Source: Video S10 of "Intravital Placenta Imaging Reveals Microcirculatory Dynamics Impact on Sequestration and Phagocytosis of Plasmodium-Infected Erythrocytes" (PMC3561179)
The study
The authors use two-photon microscopy in living, anaesthetised mice infected with Plasmodium berghei ANKA to watch blood flow and infected erythrocytes (IE) in the exposed placenta of pregnant females.

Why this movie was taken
It is a comparison outside the placenta, using the same imaging set-up. A non-pregnant BALB/c female was given 10^6 IE and imaged about 1 week later in the surgically exposed popliteal lymph node. Green: GFP made by the parasites, marking IE. Red: Dextran-Rhodamine injected intravenously just before imaging, labelling the blood fluid. Unlabelled tissue is black. White arrows point to IE. Single panel, single focal plane; the printed clock runs from 0.00 to 1.47 min (about 1.5 min acquisition), played at 5 frames/s. The methods give 1.8 s per frame in general, but the number of distinct frames suggests a shorter interval here, so this is unsure. Scale bar 20 µm by the video caption (a related still figure says 50 µm).

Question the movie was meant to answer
How do IE behave inside peripheral blood vessels, including in relation to the vessel walls?

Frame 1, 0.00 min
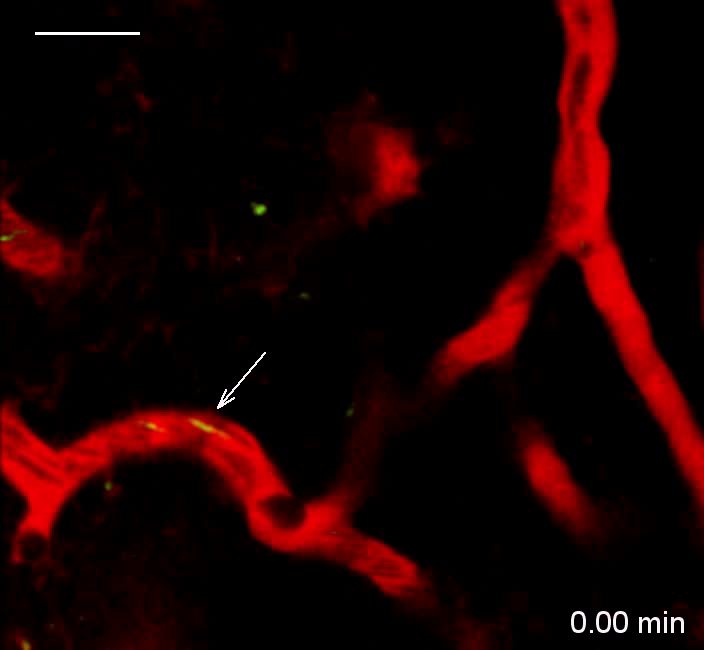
The lymph node's small blood vessels bring in oxygen and lymphocytes, and about a week after infection they also carry erythrocytes containing P. berghei. Dextran-Rhodamine marks the plasma, so uninfected blood cells appear only as gaps where they exclude the dye, while parasite GFP picks out the IE. The experiment asks whether IE here simply travel with the stream or slow and stick to the endothelium. In other work, P. berghei ANKA IE can bind endothelial receptors such as CD36, so adhesion is plausible.

The vessels are perfused and largely retain the dye. With the 20 µm bar, most are about 10 µm wide, capillary to small-venule size. In the arched vessel, two IE are drawn out along its axis, beside similar dark streaks from unlabelled cells; this probably means both are moving while the laser scans. By contrast, a sharp, round, dye-excluding body about 9 µm across sits at the bend downstream or upstream of them, and another lies in a side branch. They are probably leukocytes, slow or attached to the wall. Compact GFP-channel spots also lie outside visible vessels; they could be IE in unlabelled or out-of-plane vessels, parasite material inside phagocytes, or autofluorescence. One frame cannot establish flow direction or adhesion.

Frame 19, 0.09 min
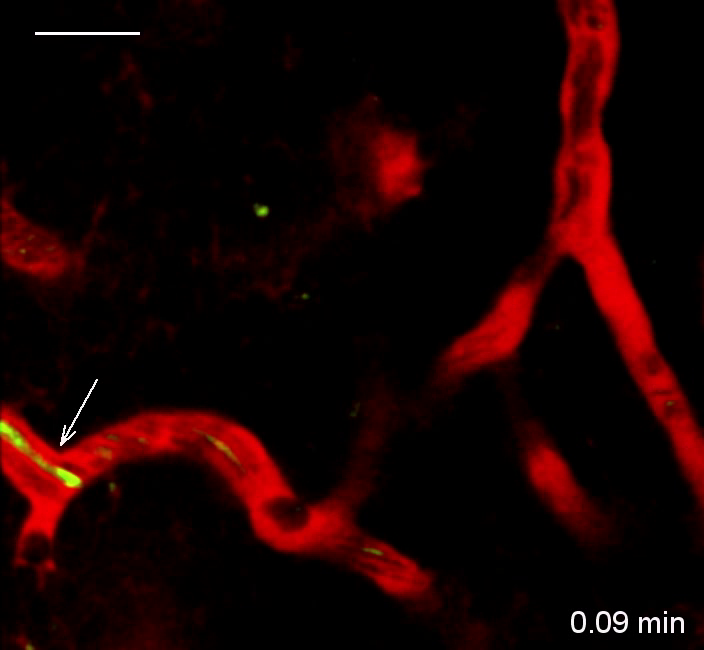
Infected erythrocytes are travelling with the bloodstream, and none is seen to arrest in a labelled vessel during these 5 s. In the arched vessel GFP streaks are rearranged at each 1.8 s step, and almost none is left at 0.06 min. The bright streak that has newly arrived runs in from the edge of the view, so its length of about 18 µm, roughly three mouse erythrocytes, is a minimum; it is probably one fast IE smeared by the scan or several in file. Its brightness could reflect a more mature parasite. Sampling is too sparse to follow one cell, give flow direction or exclude brief wall contact.

The round bodies at the bend and in the side branch have stayed put, strengthening the case for attached leukocytes. IE appear on both sides of the bend, so flow there is evidently not blocked. In the Y-shaped vessel, cell-rich stretches alternate with nearly clear plasma. Cells in its right branch look compact while those in the stem are drawn out; both speed and direction relative to the scan could cause this difference.

The brightest extravascular spot also stays fixed, which argues against a freely flowing IE in an unlabelled vessel.

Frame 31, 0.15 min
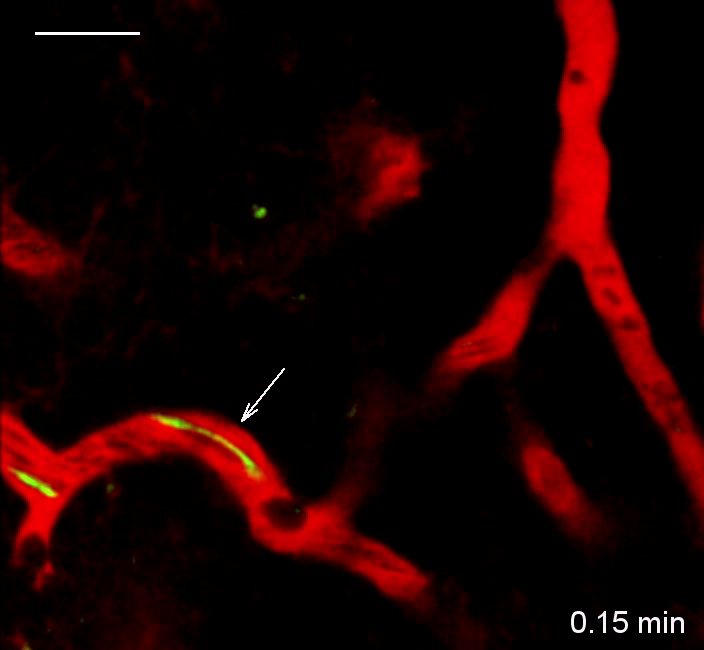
Infected erythrocytes keep passing through the node without visible arrest. At 0.12 min a single bright IE appears in the short vessel segment next to the arched vessel, while the arch holds almost no GFP; by 0.15 min that IE has gone and two new streaks occupy the arch. An IE bound firmly to endothelium should have persisted. The longer streak follows the curve for about 24 µm, consistent with one fast cell drawn out by the scan, though a file of cells remains possible.

Supply is intermittent: the stem of the Y-shaped vessel, cell-rich earlier, is now mostly plasma with one small cell-sized gap, while several compact cells occupy its right branch. Capillary networks elsewhere distribute cells unevenly at branches, which could explain this.

The presumed leukocyte at the bend and the brightest extravascular spot have not moved, so arrest would be detectable at this sampling. The body in the side branch is less fixed: it has shifted slightly away from the junction, by under 1 µm, and a thread of plasma now reaches past it, so it does not seal the branch completely.

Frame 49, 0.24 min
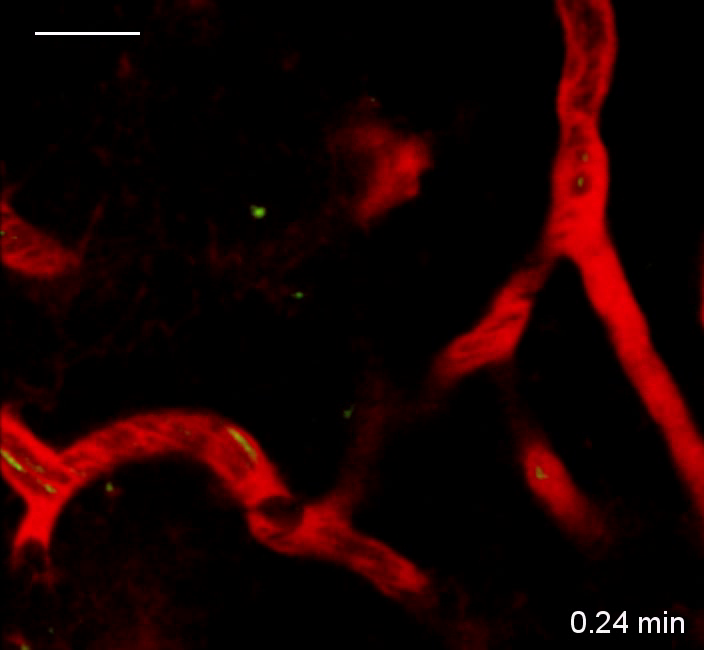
Infected erythrocytes now travel through the Y-shaped vessel too, mixed with uninfected cells in an intermittent supply. Its stem carried drawn-out cells at 0.18 min and almost pure plasma at 0.21 min, then refilled by 0.24 min with a group that includes two IE. The clearer one shows a small GFP spot inside a dye-excluding body about 4 µm wide, as expected for a parasite filling only part of its host erythrocyte. Cells in this stem look stretched at one moment and compact at another, so their speed probably fluctuates; a flow reversal could also do this. The right branch has emptied of cells while the left still carries them, consistent with uneven sharing at the fork.

In the arched vessel, the bright IE left within one 1.8 s step, and dimmer ones have since passed. The presumed leukocyte at the bend stays in place. No IE visibly arrests, but the two in the stem have been seen only once.

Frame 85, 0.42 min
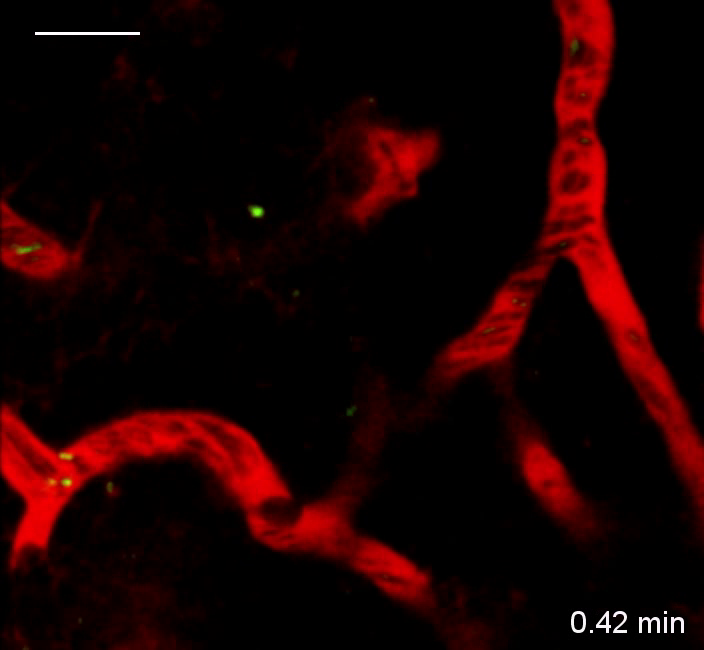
Infected erythrocytes keep travelling, but by 0.42 min flow in the Y-shaped vessel has probably changed speed or direction. Its stem, mostly plasma at 0.27 and 0.36 min with long cell streaks between, refills by 0.39 min and then shows crowded cells, some rounded and others flattened into bands across the vessel, several with a small GFP-marked parasite inside. Slower flow would restore round outlines, but cells moving against the scan, or outrunning it, would also look shortened, so slowing, reversal and acceleration cannot be told apart. Fluctuating pressure across the network is a plausible cause.

The right branch carries compact cells at 0.36 min while the stem is nearly cell-free. Uneven sharing at the fork explains this only if the stem feeds both branches; the right branch could instead be an inflow.

The two IE seen in the stem at 0.24 min had gone by 0.27 min. GFP recurs at the arch's junction, but vanishes there at 0.33 min, favouring repeated passage or brief delay over firm adhesion. IE streaks beyond the persistent, presumed leukocyte show that it does not close its vessel.

In the side branch, the round body has receded 2-3 µm from the junction since the start and its outline merges with dark cells packed behind it, so cells there creep rather than stick.

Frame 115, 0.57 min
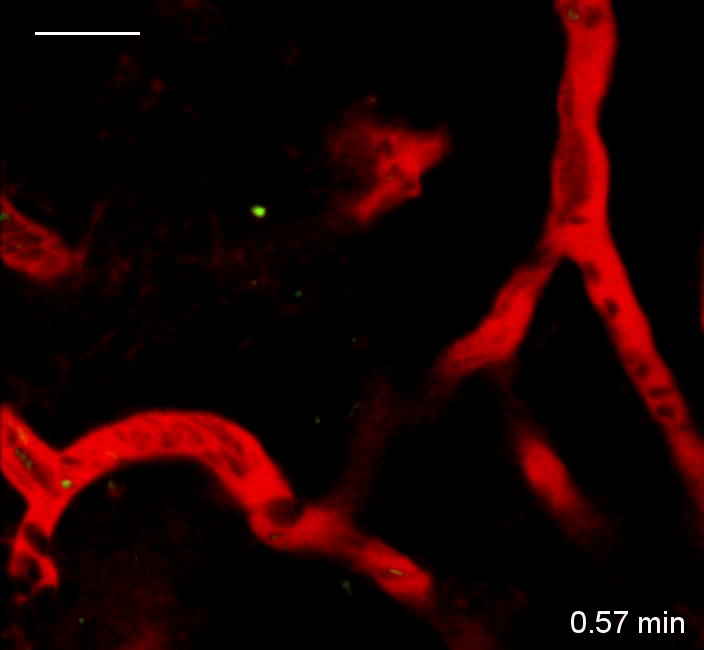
Infected erythrocytes still mostly pass through, but the arch's junction now looks like a place where some may linger. A GFP spot lies within about 1 µm of the same point on its inner wall at 0.42, 0.45, 0.48 and 0.57 min, is faint at 0.54 and is not evident at 0.51. Brief tethering or slow near-wall movement would fit, though successive IE following one path would look similar.

A very bright GFP body, about 6 µm across, appears beside the presumed leukocyte at 0.51 min and is gone 1.8 s later, when a bright streak occupies the junction. They may be one mature IE, but identity is unproven. Close passage did not produce lasting capture.

The side branch rearranges abruptly. Up to 0.51 min its plasma ends against a dark crowd of cells. By 0.57 min a drawn-out, dye-excluding body stands nearer the junction than the earlier round one did, and plasma runs beside and beyond it to other bodies deeper in the branch. The packed cells have probably loosened, with one moving up, although a focal change could also reveal them. The original round body can no longer be picked out, so it was not firmly attached or was lost from focus. The Y-shaped vessel's cell supply remains intermittent.

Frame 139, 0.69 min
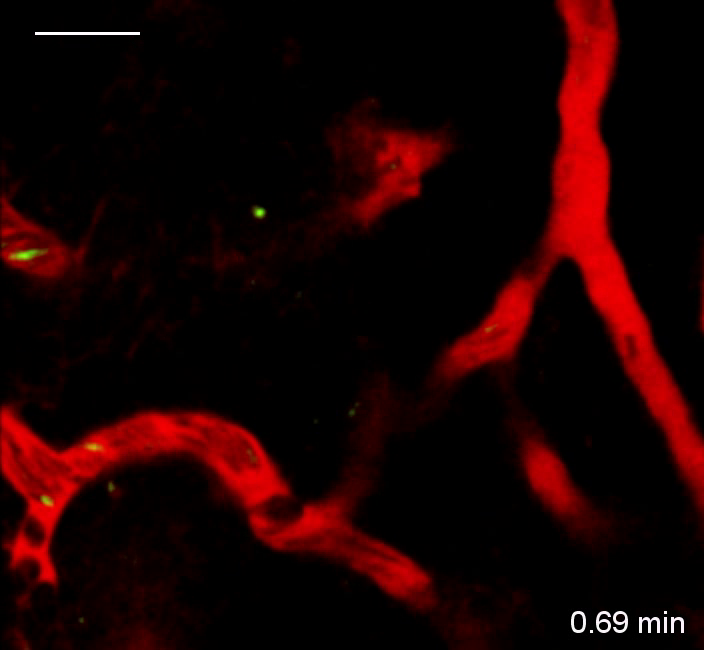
An infected erythrocyte now shows the clearest brief delay so far. A compact, bright IE, arrowed by the authors, appears at the far end of the Y-shaped vessel's right branch at 0.60 min and lies only about 2 µm closer to the fork at 0.63 min, while dye-excluding cells clear from the branch beside it. It has gone by 0.66 min. Transient wall contact or slow near-wall movement could explain this, as could two successive IE; stable adhesion could not.

A second slow candidate emerges in the blurred vessel beside the stem. A dim GFP spot, faint at 0.57 min, lies at the same place at 0.63 and then shifts about 2 µm by 0.69, at the edge of a dye-excluding body. An IE creeping through a nearly stagnant vessel would look like this; so would parasite material carried by a phagocyte.

At 0.63 min cells fill the left branch and the adjoining side of the stem, leaving the right branch as plasma. These side-by-side streams fit laminar flow, either joining or dividing at the fork.

The spot on the arch junction's inner wall is only faint at 0.60 min and then gone, which weakens prolonged tethering there. The presumed leukocyte at the bend remains. Another IE appears as a bright streak in the separate vessel segment at 0.69 min.

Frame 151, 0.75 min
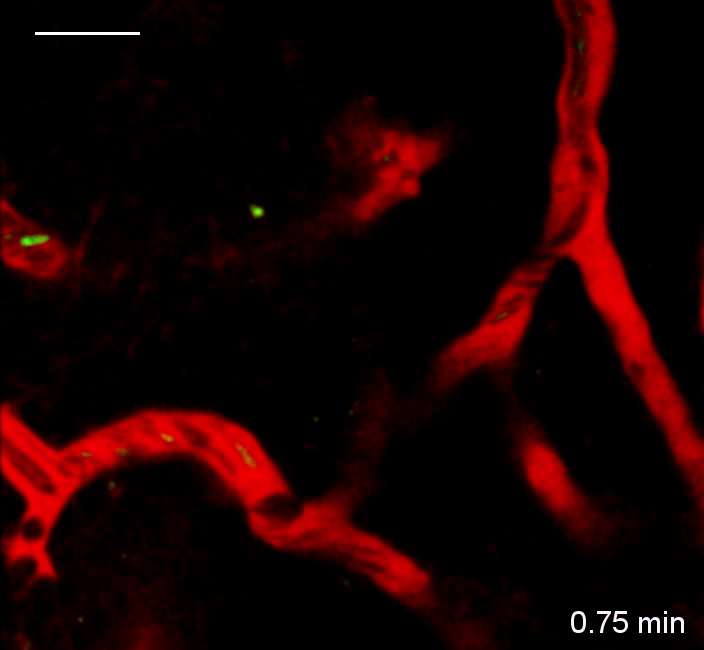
Infected erythrocytes are showing a mixture of rapid transit and possible short delays. In the separate vessel segment beside the arch, bright elongated GFP recurs within about 3 µm at 0.69, 0.72 and 0.75 min, changing shape, with a fainter second streak at 0.72. One IE creeping along or tethered to the wall would fit, but so would successive IE; an IE here at 0.12 min left within one step. The shifting position argues against firm arrest over these 3.6 s.

In the blurred vessel beside the stem, the dim GFP spot advances a little further at each step and by 0.75 min has covered nearly 4 µm in 7 s, with a dye-excluding body beside it. At about 0.5 µm/s, this is creeping, not free flow, and the pair looks like an IE in a nearly stagnant vessel.

By contrast, the authors' arrowed IE appears just beyond the presumed leukocyte at 0.72 min and has gone by 0.75, so passing this narrowing did not trap it. GFP in the arch is also replaced at each step.

Cells re-enter the plasma-filled Y-shaped stem, including an IE with its parasite visible inside a dye-excluding body. By 0.75 min a cell-rich stream links the stem with the left branch, while the right branch is mostly plasma. This again indicates little mixing at the fork, but its direction remains unresolved.

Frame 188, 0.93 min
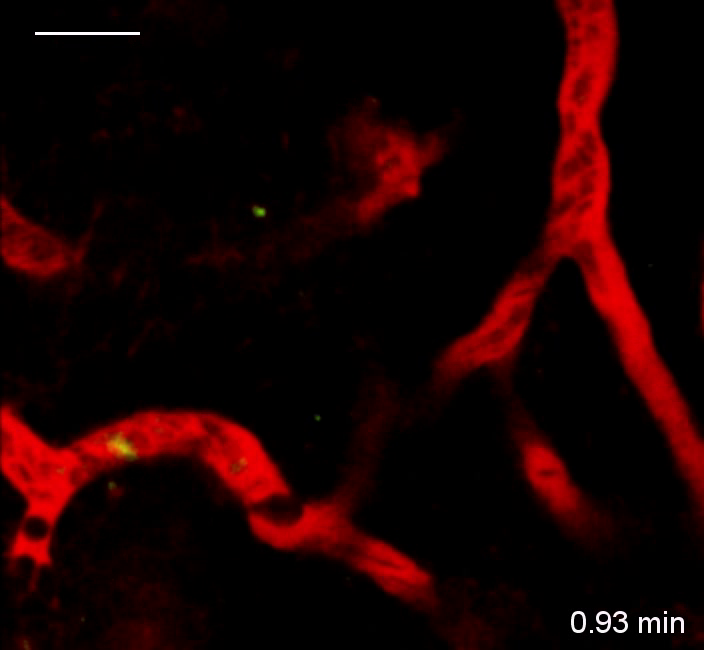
Infected erythrocytes still mostly move on. The bright IE in the separate segment is gone at 0.78 min, so any tethering there lasted only a few seconds. A bright IE at the far end of the Y-shaped stem at 0.81 min is likewise gone one step later. GFP spots near the fork lie about 3 µm apart at 0.87 and 0.90 min, then none remains; one slow IE or two successive cells would fit. The arch briefly carries several separate IE at 0.90 min, showing that they arrive in clusters.

The best candidate for retention is the dim GFP spot in the blurred vessel beside the stem. After its slow approach it now stays within about 1 µm from 0.75 to 0.90 min, faint at 0.78 and barely detectable at 0.93. Wall adhesion is possible, but so are near-stagnant flow, phagocytosed parasite material and autofluorescence, with small focus shifts explaining the gaps. Its earlier movement makes a fixed autofluorescent structure less likely.

Cells keep occupying the stem and left branch, while the right branch stays mostly plasma. The presumed leukocyte at the bend remains. In the side branch, the nearest dye-excluding body, now round, has edged toward the junction by about 1 µm since 0.63 min, while cells in the arch stream past its mouth.

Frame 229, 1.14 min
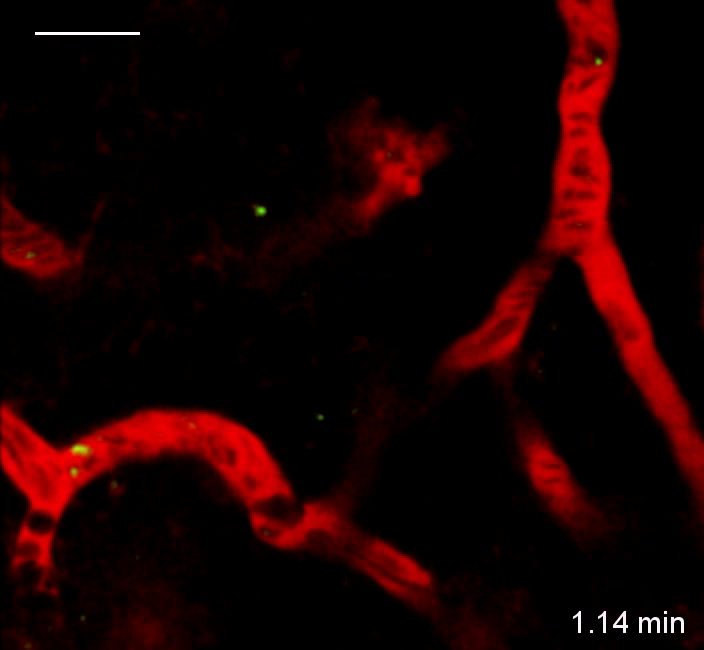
Infected erythrocytes arrive in bursts at the arch's junction, yet the bursts clear without visible capture. One bright cluster is there at 1.02 min and at least three separate GFP bodies at 1.05, but none remains at 1.08; two more IE sit nearby at 1.14. Passing clusters explain this better than firm adhesion, though contact shorter than a frame interval would be missed.

Flow in the arch has probably slowed. Early on, IE and uninfected cells were drawn into streaks, some of them 10-24 µm long; now most GFP bodies are 2-4 µm long and many dark cells show compact outlines. A change of direction relative to the scan could contribute. Slower flow gives IE more time near the wall, yet none is seen to settle.

The right branch of the Y-shaped vessel carries brief pulses of cells: streams with drawn-out IE at 0.96 and 1.05 min alternate with nearly pure plasma at 1.02 and 1.08. The left branch keeps compact cells throughout, so the branches probably differ in speed or direction.

GFP appears at the same place beside the presumed leukocyte at 0.99 and 1.14 min but is absent between, suggesting repeated passage. The faint spot in the blurred vessel beside the stem recurs, undetectable at 1.02 min, so something there is probably retained. In the side branch, the nearest body creeps another 1-1.5 µm toward the junction.

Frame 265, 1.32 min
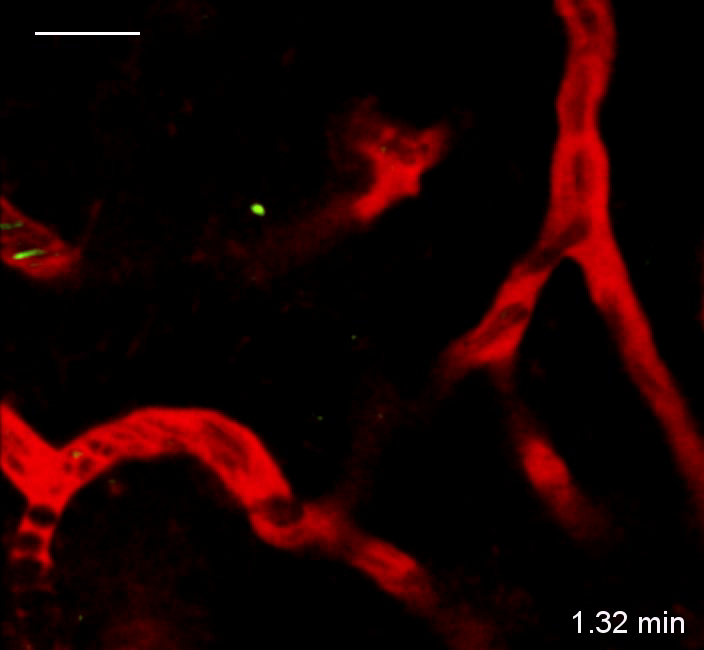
Infected erythrocytes continue in transit, apparently including mature stages. A very bright, compact GFP body 5-6 µm across sits in the arch at 1.26 min and is gone by 1.29; its size suggests a late parasite filling its host cell. In other work *P. berghei* schizonts are the stage that sequesters, chiefly in lung and adipose tissue, while mature trophozoites and gametocytes keep circulating (PMC2947991); whichever this is, it is not held here. GFP lies within a few micrometres of the arch junction from 1.23 to 1.29 min but has left that position by 1.32, so brief delay or successive IE remain possible. Cells in the arch still look compact, as expected for slower flow.

The faint spot in the blurred vessel beside the stem persists to 1.29 min, at the edge of a dye-excluding body, which strengthens the case for a retained cell, an IE or a phagocyte. At 1.32 min it dims and shifts, and a second, fainter spot appears about 3 µm away.

Beyond the junction, the side branch holds a file of dark bodies about 5-6 µm wide, which could be erythrocytes or small leukocytes. The file is inching toward the arch: the nearest body, now flattened across the branch, has advanced about 1 µm since 1.14 min, and another follows it. The Y-shaped stem goes from crowded to mostly plasma by 1.29 min, showing that supply still fluctuates.

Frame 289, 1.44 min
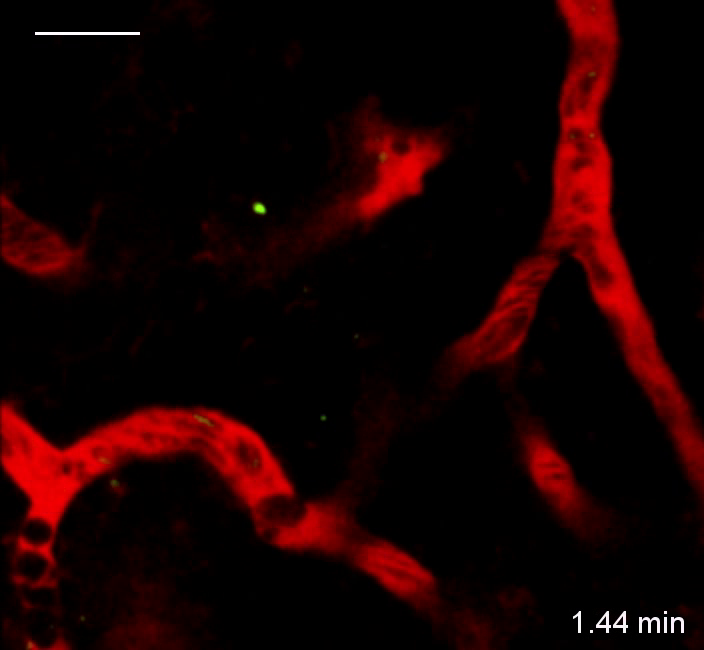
Infected erythrocytes remain in transit to the end of this interval, with no firm arrest that can be demonstrated. The bright IE in the separate vessel segment leaves within one step, and GFP in the arch is rearranged at every step. A cluster at its junction at 1.41 min, with another bright IE nearer the bend, has cleared by 1.44, leaving dimmer cells. The Y-shaped stem refills with compact cells, some carrying small parasites, as its fluctuating supply continues.

The slow file in the side branch reaches its exit. The nearest body narrows in the junction's mouth at 1.41 min and is gone by 1.44, most likely swept into the arch stream, while the next two, about 5-6 µm across, have each advanced about 1.5 µm toward the junction. At roughly 0.1-0.3 µm/s the cells are creeping, not stuck. They could be erythrocytes in a nearly stalled side stream or leukocytes crawling along the wall; the dye shows only their outlines. The presumed leukocyte at the bend still holds its position as IE pass.

In the blurred vessel, the GFP spot followed earlier fades and drifts away, while a second one, about 3 µm from it, brightens and now sits beside a large dye-excluding body. The retained signal is therefore not one immobile object; slow IE, an adherent IE and phagocytosed parasite all remain possible.

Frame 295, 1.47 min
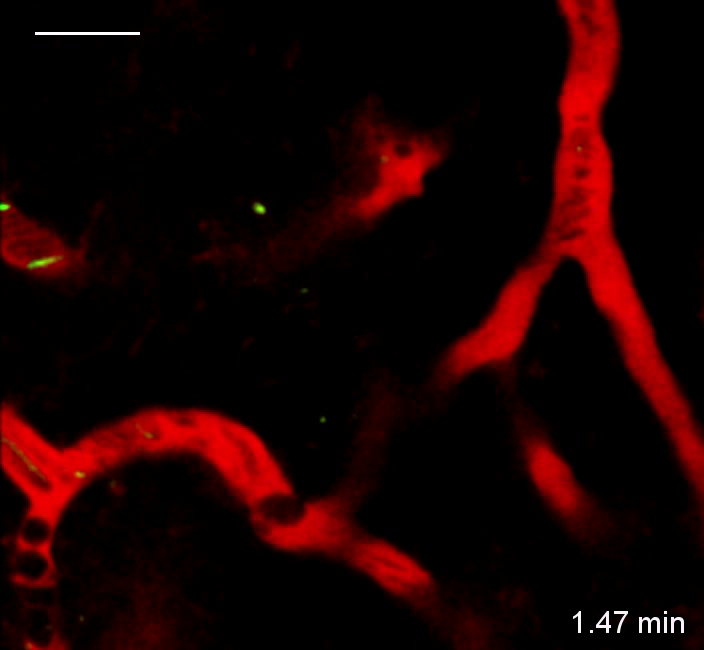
Infected erythrocytes end the sequence as they began, arriving and leaving with the blood. Two bright IE now occupy the separate vessel segment, which held none at 1.44 min. One is drawn out over about 6 µm along the wall, but a single sighting shows closeness, not adhesion. In the arch, the previous GFP streaks are replaced, including a new one about 12 µm long in the arm entering the junction, so cells there are again drawn out.

The left branch of the Y-shaped vessel, packed at 1.44 min, is now nearly pure plasma, like the right. Cells persist in the stem, one carrying a small parasite. The left branch's supply is therefore intermittent too, though flow direction stays unresolved.

The presumed leukocyte at the bend, two creeping side-branch bodies and the newer GFP spot in the blurred vessel persist. Over about 1.5 min, IE mainly transit, with possible seconds-long delays. Among labelled vessels, only the blurred one holds GFP for long, and its spots move slowly before and after pausing, which fits near-stagnant flow at least as well as adhesion. The fixed extravascular spot could also be an IE, held in an unperfused capillary, or phagocytosed material or autofluorescence. Contacts shorter than a frame interval and adhesion outside this plane remain untested.

